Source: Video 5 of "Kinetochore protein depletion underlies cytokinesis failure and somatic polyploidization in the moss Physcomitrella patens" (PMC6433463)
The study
The authors tag conserved kinetochore proteins, which connect chromosomes to spindle microtubules, and knock them down by inducible RNAi in living moss protonemal cells, to learn where they are and what they do in a plant.

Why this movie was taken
It is part of the long-term, low-magnification screen of RNAi lines for growth and division phenotypes. RNAi was induced with 5 µM β-estradiol 5–6 days before imaging. Green is GFP-tubulin (label: MTs, microtubules); magenta is histone H2B-mRFP (label: nucleus). Top left panel: GH, the control parental line. The four rows below target CENP-C, Nnf1, KNL1 and Nuf2, each with two RNAi constructs: exon (left) and 5'UTR (right). Single focal plane, one image every 3 min; printed clock from 00:00 to 10:18 hr:min. Scale bar 100 µm. Panels may end at different times; only the control remains in the last frame. White boxes (control) and white, yellow and cyan arrowheads were added by the authors to point out cells or events.

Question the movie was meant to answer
How do cells grow and divide, and what do their nuclei look like, when each of these genes is knocked down, compared with the control?

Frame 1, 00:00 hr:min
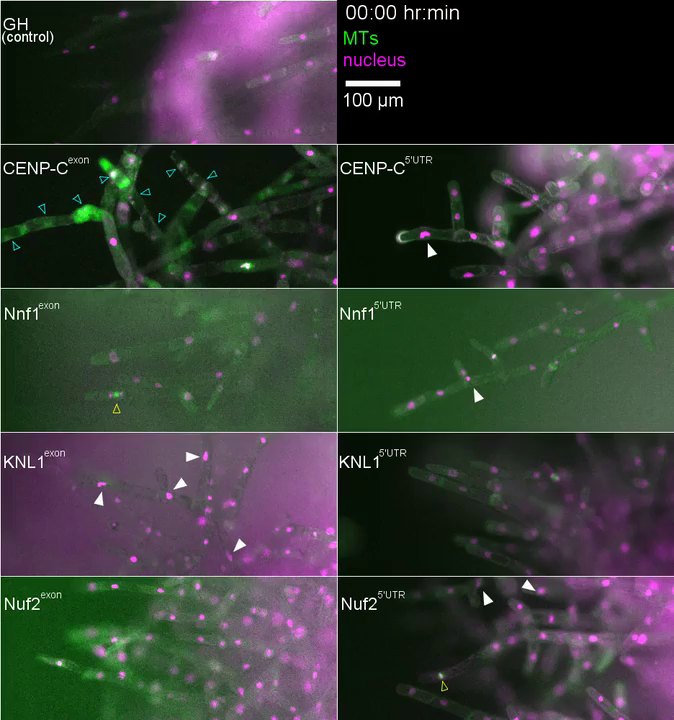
Each filament is moss protonema, a single file of cells that normally extends by tip growth of its apical cell, which divides repeatedly and leaves one nucleus in each daughter. At division, microtubules form a spindle that must attach to every chromosome through its kinetochore. In other eukaryotes CENP-C links centromeric chromatin to the outer kinetochore, Nnf1 belongs to the Mis12 complex, KNL1 is a scaffold that also supports checkpoint signalling, and Nuf2 is part of the microtubule-binding Ndc80 complex. Depleting any of them should cause missegregation, and the movie tests what that does to nuclei, division and growth.

RNAi has already run for 5–6 days, so this is an accumulated state rather than the onset. Control filaments carry compact, well-spaced H2B-marked nuclei. In CENP-C 5'UTR and KNL1 exon, some arrowed cells instead hold elongated or lobed nuclei, as expected if chromosomes had been left behind in earlier divisions. Several CENP-C exon cells show patchy or very bright green signal and no clear nucleus; they are probably dying, and autofluorescence may add to that signal.

Depleted cells can still enter division. Tubulin is concentrated on unsegregated chromatin in the yellow-marked Nuf2 5'UTR cell and in unmarked CENP-C exon, Nuf2 exon and Nnf1 5'UTR cells, so all four are probably in mitosis. The yellow-marked Nnf1 exon cell is further on: tubulin lies between two H2B masses, consistent with a phragmoplast, the microtubule array that builds the new cell plate.

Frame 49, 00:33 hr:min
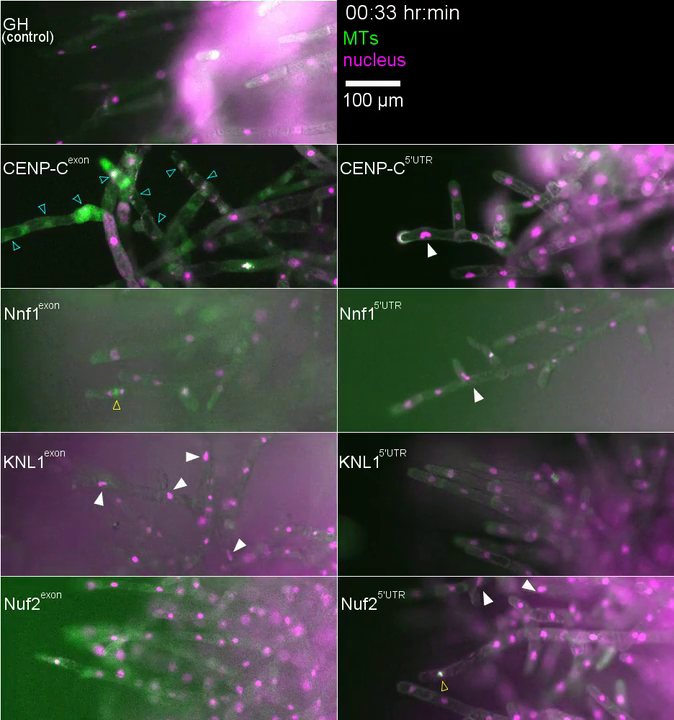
Four cells that began with tubulin on compact chromatin still hold it after 33 min: the yellow-marked Nuf2 5'UTR cell and unmarked cells in CENP-C exon, Nuf2 exon and Nnf1 5'UTR. None shows two separating chromatin masses. Moss protonemal cells normally reach anaphase within roughly ten minutes of nuclear envelope breakdown, so all four are probably delayed in mitosis. Poor kinetochore–microtubule attachment, possibly keeping the spindle checkpoint active, would explain it. In the CENP-C exon cell a small H2B speck sits off the main mass, perhaps a chromosome that has not aligned.

The yellow-marked Nnf1 exon cell had segregated before recording began. Its two H2B masses move slightly further apart around a tubulin-rich midzone, consistent with a phragmoplast in the gap, so depleted cells can pass anaphase, although lagging chromosomes cannot be ruled out.

The arrowed Nnf1 5'UTR cell shows a different defect. Its two nuclei, about 14 µm apart at the start, draw together until they touch by about 00:24. A finished cell plate would keep daughters apart, so this cell is probably binucleate after failed cytokinesis.

The misshapen nuclei in CENP-C 5'UTR and KNL1 exon do not visibly change, and the cyan-marked CENP-C exon cells show no recovery or growth.

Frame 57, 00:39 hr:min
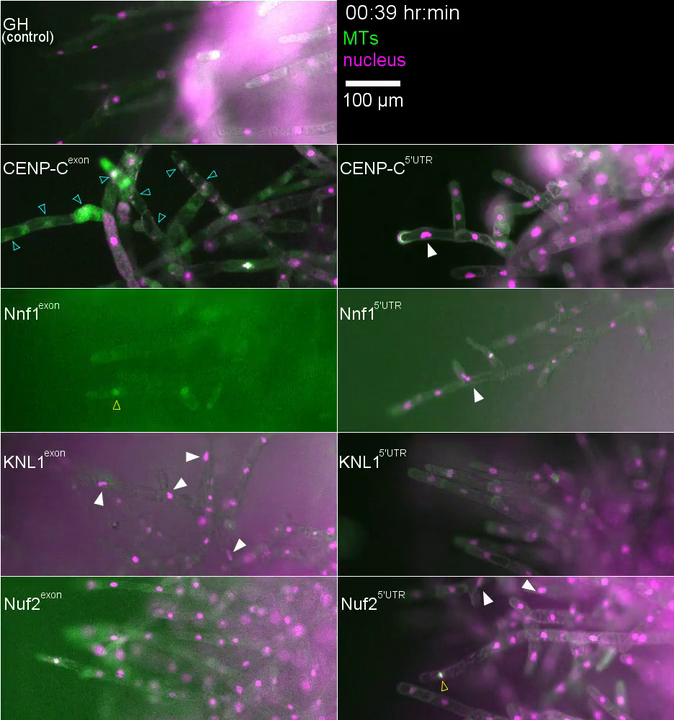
The Nuf2 5'UTR cell is still held in what looks like mitosis: after 39 min its tubulin and H2B remain together in one compact spot, with no separating chromatin masses. Six more minutes without segregation strengthens the case for a prolonged delay, probably because kinetochores lacking Ndc80 attach poorly to microtubules. Whether the checkpoint is enforcing the delay cannot be told from these markers.

The yellow-marked Nnf1 exon cell keeps a tubulin focus between the sites where its two chromatin masses lay, consistent with a phragmoplast still building the cell plate. H2B signal is missing from that whole panel at this time point, so the nuclei have not been lost, but their segregation cannot be checked.

In CENP-C exon, an unmarked cell also keeps tubulin concentrated around bright chromatin, possibly a spindle, with no clear anaphase yet. The lobed CENP-C 5'UTR nucleus and the misshapen KNL1 exon nuclei are unchanged, and six minutes is too short to judge tip growth.

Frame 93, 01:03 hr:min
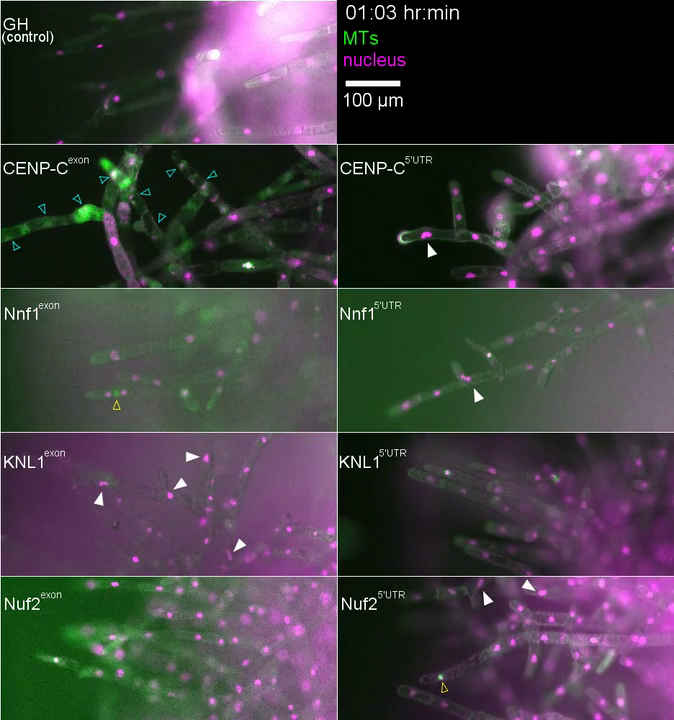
Mitosis is stalled in several lines. The Nuf2 5'UTR cell still holds its tubulin and H2B in one compact spot at 63 min, and so do the unmarked CENP-C exon cell, a Nuf2 exon apical cell and a Nnf1 5'UTR side-branch cell, all of which already looked mitotic when recording began. Poor kinetochore-microtubule attachment probably delays anaphase in all of them, with or without checkpoint enforcement, although a single focal plane cannot confirm spindle structure in each.

The first Nnf1 exon cell is different. With H2B visible again, two separate chromatin masses flank the tubulin focus, now about 26 µm apart, so its segregation holds. The tubulin remaining between them fits a phragmoplast still completing the cell plate, and depletion in this cell may be incomplete. Another cell in that panel has gathered tubulin on its compact chromatin since about 00:18–00:36 and has probably entered mitosis too.

In KNL1 5'UTR, one cell gathers tubulin onto its chromatin from about 00:54 and has probably just entered mitosis. The misshapen CENP-C 5'UTR and KNL1 exon nuclei remain unchanged.

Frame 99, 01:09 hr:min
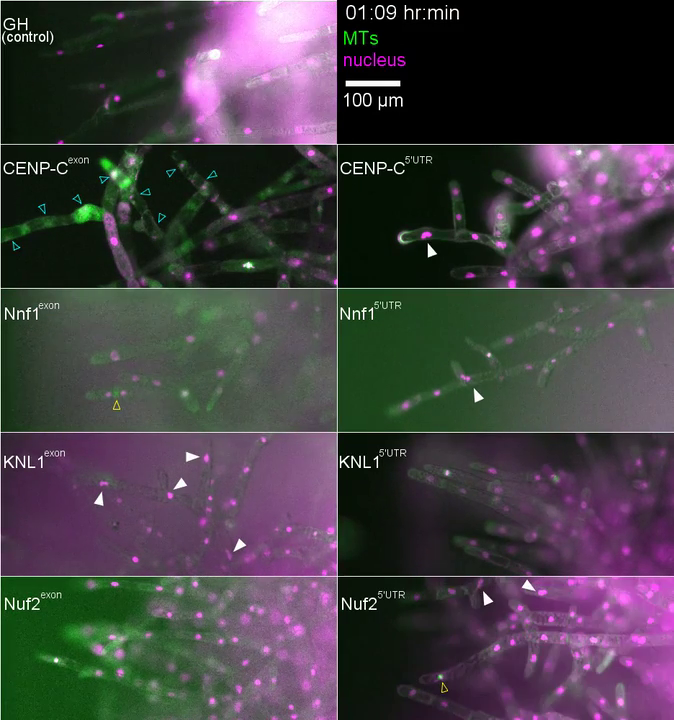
No cell visibly changes mitotic stage in these six minutes, which mainly lengthens the apparent delays. The yellow-marked Nuf2 5'UTR cell still has tubulin and H2B in one compact spot at 69 min, and the mitotic cells in CENP-C exon, Nuf2 exon and Nnf1 5'UTR, just as old, also show no separating chromatin. In the KNL1 5'UTR cell, tubulin has sat on the chromatin for about 15 min; allowing for prophase, that is not yet clearly longer than a normal mitosis.

The Nnf1 exon cell keeps tubulin between its two chromatin masses, at least 69 min after they separated. Its phragmoplast may therefore be slow to finish the cell plate, although neither the plate nor any chromosome trapped in it can be resolved here. The misshapen nuclei in CENP-C 5'UTR and KNL1 exon persist.

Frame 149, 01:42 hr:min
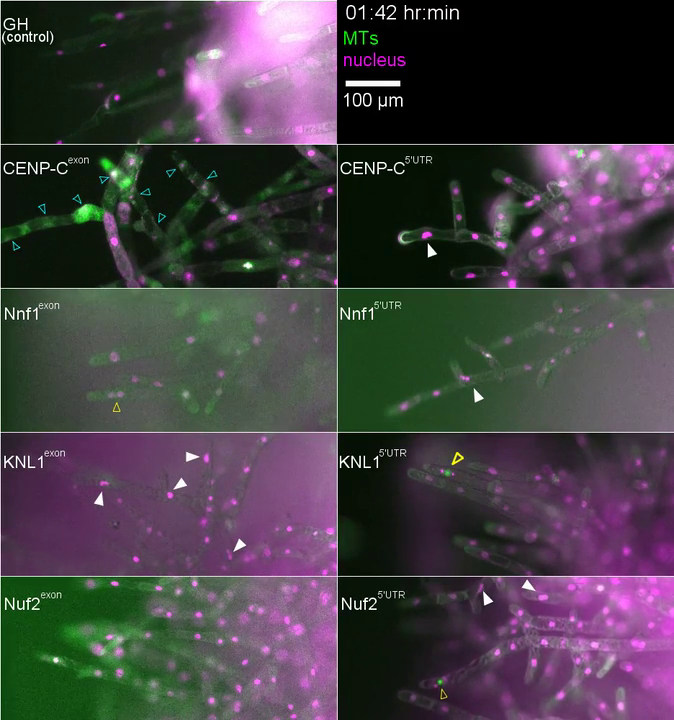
Two delayed cells have gone through anaphase. In the yellow-marked Nuf2 5'UTR cell, tubulin and H2B stayed in one spot until about 01:15; H2B then split, and by 01:30 two masses lay about 22 µm apart on either side of a tubulin focus, consistent with a phragmoplast. It therefore spent at least 75 min in mitosis, a severe delay but not a permanent block.

The marked KNL1 5'UTR cell follows. Its tubulin and H2B stayed together until about 01:24–01:27, then H2B masses appeared on either side of the tubulin. Roughly 30 min passed from tubulin gathering to segregation, so its mitosis was mildly delayed at most, perhaps because residual KNL1 allowed enough attachments. Lagging chromosomes cannot be resolved.

In the Nnf1 exon cell, the midzone tubulin has faded and the two chromatin masses have closed from about 27 to 15 µm, now almost side by side. A completed plate would normally keep daughter nuclei apart, so cytokinesis has probably failed, leaving a binucleate cell; the phragmoplast I called slow may instead have disassembled without finishing.

The CENP-C exon, Nuf2 exon and Nnf1 5'UTR cells still show no clear segregation.

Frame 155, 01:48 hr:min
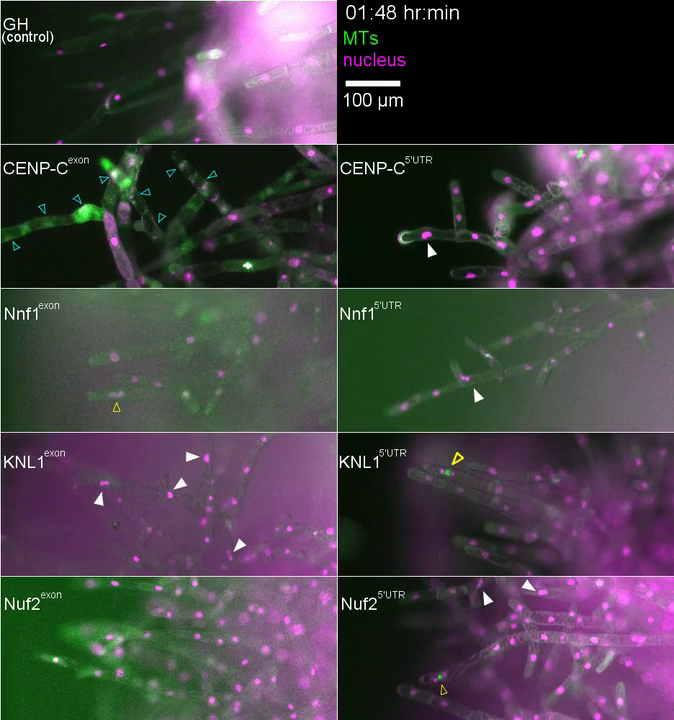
The KNL1 5'UTR cell is still in cytokinesis. Its tubulin focus stays between two small H2B masses, about 15 min after tubulin and chromatin first came apart, as expected if a phragmoplast is still building the cell plate. This supports the reading that its mitosis ended in anaphase, but whether the plate will be completed is not yet clear.

The yellow-marked Nuf2 5'UTR cell is at the same stage: one H2B mass lies on each side of its tubulin focus, consistent with a phragmoplast after its long delay, though whether the masses carry equal chromosome sets cannot be judged. The brief H2B brightening across that whole panel is an imaging change, not a cell response.

The CENP-C exon and Nuf2 exon cells still hold tubulin around unsegregated chromatin, now for at least 108 min each. The Nnf1 5'UTR spot, equally long-lived, has become elongated along the filament, perhaps the start of anaphase. In Nnf1 exon, the two nuclei have come together with no renewed midzone tubulin, consistent with failed cytokinesis.

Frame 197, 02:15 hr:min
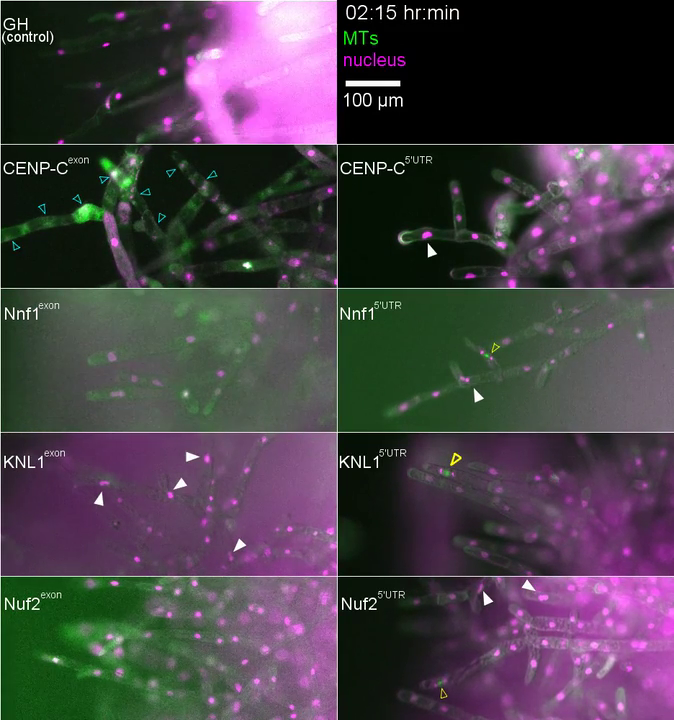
The Nnf1 5'UTR side-branch cell, now marked in yellow, has gone through anaphase. At 01:48 its tubulin and H2B formed one elongated signal; H2B masses emerge at its ends from about 01:54, and by 02:06 they lie about 23 µm apart around a compact tubulin focus, consistent with a phragmoplast. It looked mitotic from the first frame, so it spent at least 1 h 50 min there, and Nnf1 depletion probably delayed segregation without blocking it. Whether chromosomes lagged cannot be resolved.

The KNL1 5'UTR cell still has tubulin between its daughter chromatin masses about 42 min after segregation. In Nuf2 5'UTR, the tubulin between the two H2B masses has dimmed, which fits a phragmoplast disassembling. The CENP-C exon and Nuf2 exon cells remain unsegregated after at least 135 min.

In Nnf1 exon, the paired nuclei form one elongated body, supporting failed cytokinesis. Another cell there, with tubulin on its chromatin since about 00:30 or earlier, still shows none separating, so it too is probably delayed.

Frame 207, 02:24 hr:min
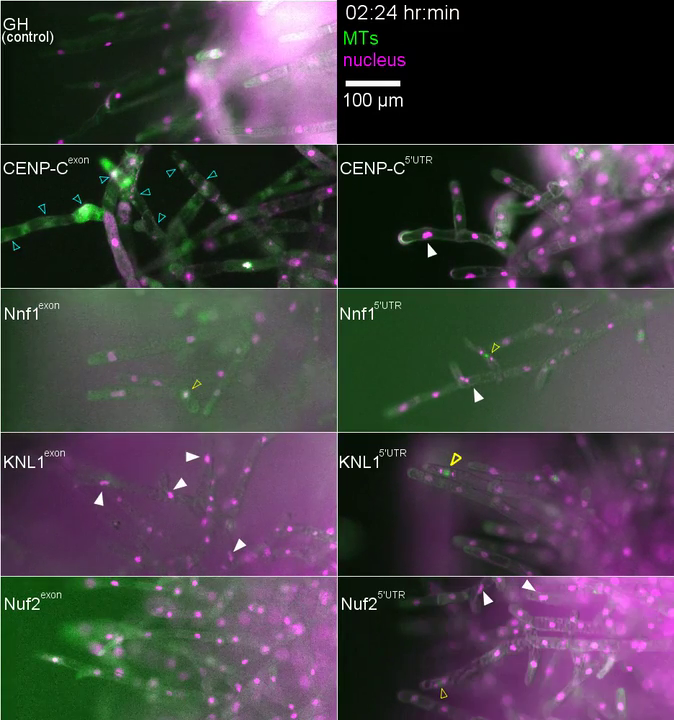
The Nuf2 5'UTR cell is leaving cytokinesis. Its tubulin focus, already dim at 02:15, is now barely distinguishable between two H2B masses about 18 µm apart, slightly closer than just after segregation. The phragmoplast has therefore probably disassembled; whether chromosomes were shared equally or a cell plate formed remains unresolved.

In Nnf1 exon, the cell with long-standing tubulin on compact chromatin is now marked in yellow and still unsegregated, close to two hours after it condensed, which is a severe delay. In Nnf1 5'UTR the outcome varies from cell to cell: one side-branch cell gathered tubulin on its nucleus from about 01:57 and segregates at about 02:18–02:21, close to a normal pace, perhaps because knockdown there is weak. The marked cell in the same line keeps tubulin between its daughter masses.

The KNL1 5'UTR cell retains its tubulin focus between two H2B masses about 51 min after segregation, consistent with a phragmoplast that has not finished or disassembled. No anaphase is visible in the CENP-C exon and Nuf2 exon cells after at least 144 min, so their apparent arrest continues.

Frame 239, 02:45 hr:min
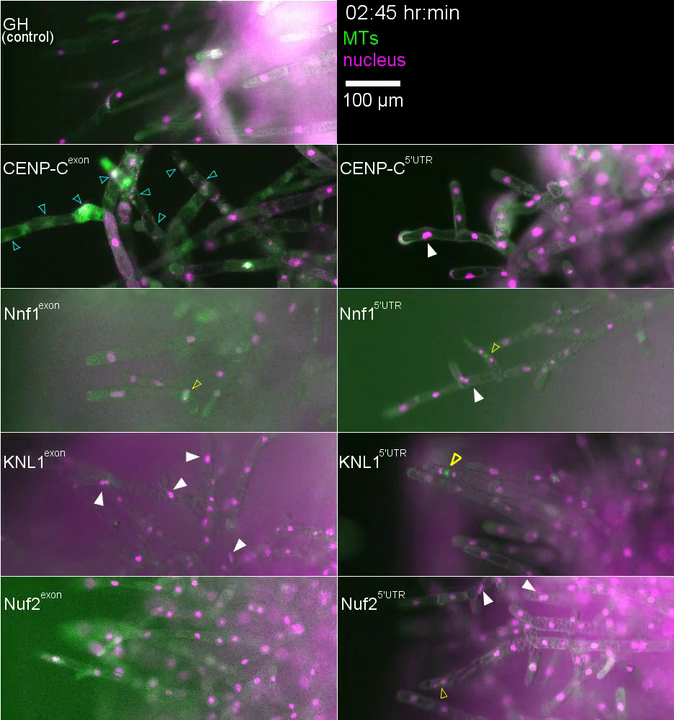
The marked Nnf1 exon cell has finally segregated. Its H2B stretched along the filament at 02:27–02:30 and two unequal-looking masses are apparent by about 02:36, with tubulin massed between them, after roughly two hours in mitosis. H2B signal still trails between the masses, which could be lagging or bridging chromatin, although the cell is slightly out of focus.

The marked Nnf1 5'UTR cell is finishing division. The tubulin between its daughter chromatin masses has faded since 02:24 without ever broadening, while the masses stay apart, so its phragmoplast is probably disassembling; whether it completed a cell plate is not resolved. In the other Nnf1 5'UTR side branch, by contrast, tubulin lies between the new daughter masses as a phragmoplast soon after segregation.

In KNL1 5'UTR, tubulin persists between the daughter masses about 72 min after segregation, now as a smaller focus. Its phragmoplast is therefore slow to clear, and chromatin trapped in the division plane is one possible but unseen cause. The CENP-C exon and Nuf2 exon cells show no clear segregation after at least 165 min.

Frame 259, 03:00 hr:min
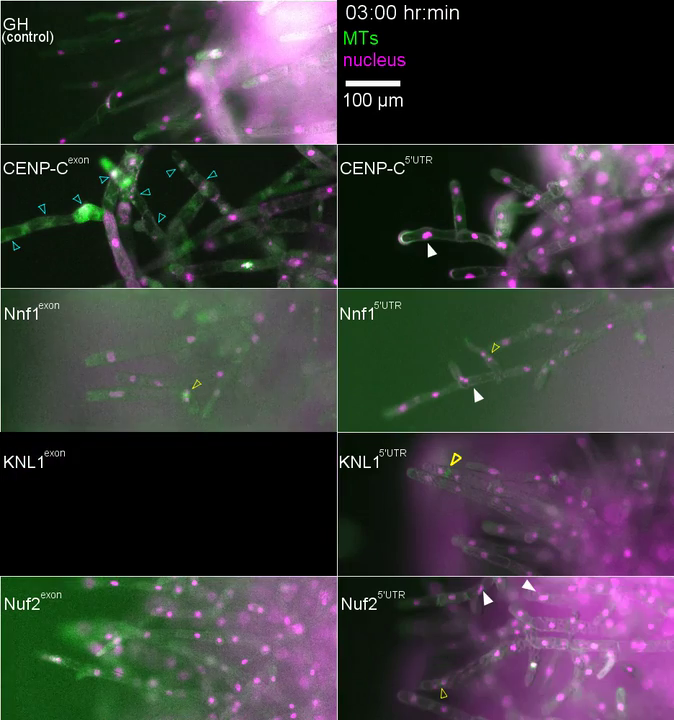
The KNL1 5'UTR cell appears to be finally leaving cytokinesis. The tubulin between its daughter chromatin masses has dimmed and become diffuse, about 87 min after segregation, so its phragmoplast is probably disassembling. The masses are still about 30 µm apart, so the plate's fate is open.

The marked Nnf1 5'UTR nuclei have begun to approach each other, from about 23 to 14 µm, now that their midzone tubulin is gone. A finished plate would prevent this, so cytokinesis is probably failing.

In Nuf2 5'UTR, a different cell, in a side branch, has concentrated tubulin on its compact nucleus since about 02:48 and has probably entered mitosis. Nuf2-depleted cells can therefore still start division.

The marked Nnf1 exon cell keeps tubulin between its chromatin masses, consistent with a phragmoplast. In the CENP-C exon and Nuf2 exon cells, H2B has begun to spread along the filament axis since about 02:51, perhaps a slow or failing metaphase alignment giving way, but no separate masses are clear after 3 h. The KNL1 exon recording has ended, with its misshapen nuclei unresolved to the last.

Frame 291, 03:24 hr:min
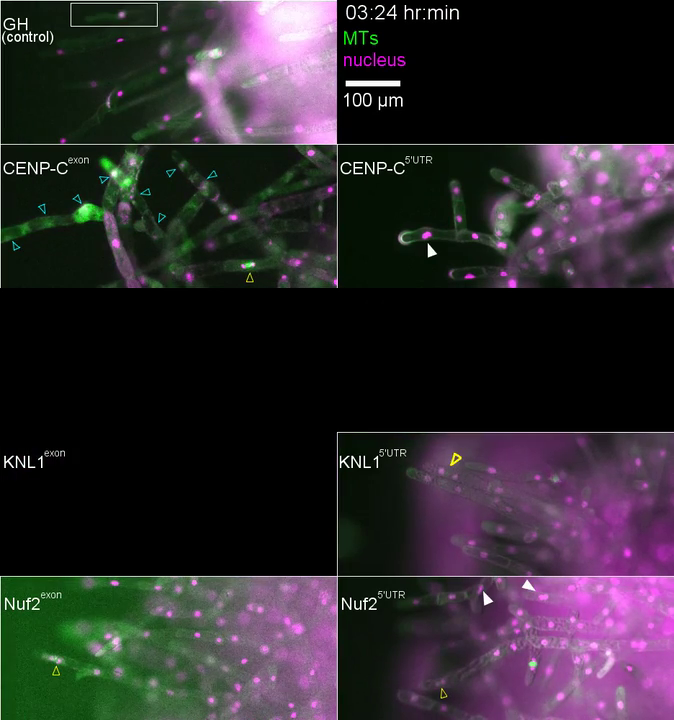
The long-stalled CENP-C exon cell, now marked in yellow, segregates its chromatin. H2B, already stretched along the spindle axis, resolves into two masses at about 03:21–03:24 with tubulin between them, consistent with anaphase leading into a phragmoplast. It looked mitotic from the first frame, so at least 3 h 20 min of apparent mitosis came before; what I called an arrest was a severe delay. Residual CENP-C may eventually have supported enough attachments, or the checkpoint may have been overridden; equal segregation cannot be judged.

The marked Nuf2 exon cell, equally long delayed, has lost its compact tubulin focus and its H2B has split. In the Nuf2 5'UTR side branch, two masses flank a tubulin band from about 03:15, a mitosis of only about 25 min. The first Nuf2 5'UTR cell shows the opposite outcome: its daughter nuclei have closed to within about 7 µm, so it is probably binucleate.

Before the Nnf1 panels stopped, the marked Nnf1 5'UTR nuclei had met by 03:06, indicating failed cytokinesis, whereas the prompt side-branch cell carried a broad phragmoplast. The KNL1 5'UTR phragmoplast has disappeared. In the control, the boxed cell has gathered tubulin on its chromatin since about 03:12–03:15 and has probably entered mitosis.

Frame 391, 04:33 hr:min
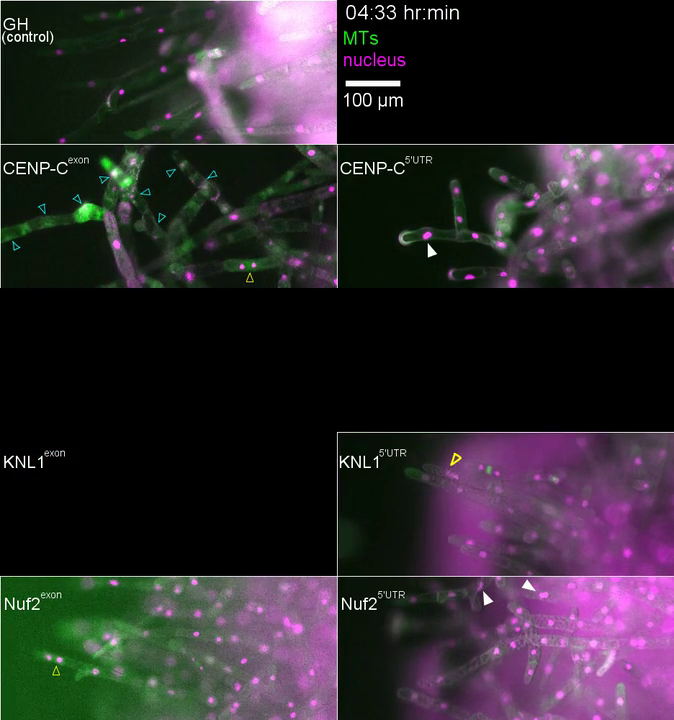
The control now gives the reference division. The boxed cell's chromatin splits at about 03:36, roughly 20 min after tubulin first gathered on it. A phragmoplast stays between the masses for nearly an hour, dimming by 04:33, while the two nuclei move more than 60 µm apart, as expected once a plate divides the cell.

Knockdown cells differ. In CENP-C exon, the long-delayed cell's phragmoplast widens late and fades, leaving two compact nuclei only about 20 µm apart. The marked Nuf2 exon cell also has two nuclei at similar spacing and little midzone tubulin. In the Nuf2 5'UTR side branch, tubulin formed a broad band between chromatin masses, confirming a phragmoplast, then faded after 04:09 with the nuclei well apart, so that cell probably divided normally.

In KNL1 5'UTR, a neighbouring cell concentrated tubulin on its chromatin around 03:54, segregated by 04:12 and now holds a broadening phragmoplast. This prompt passage suggests that effective knockdown varies between cells. The marked pair of nuclei there has moved close together since about 03:30, so cytokinesis probably failed.

The arrowed CENP-C 5'UTR nucleus has become less elongated, but its apical cell shows no visible tip growth.

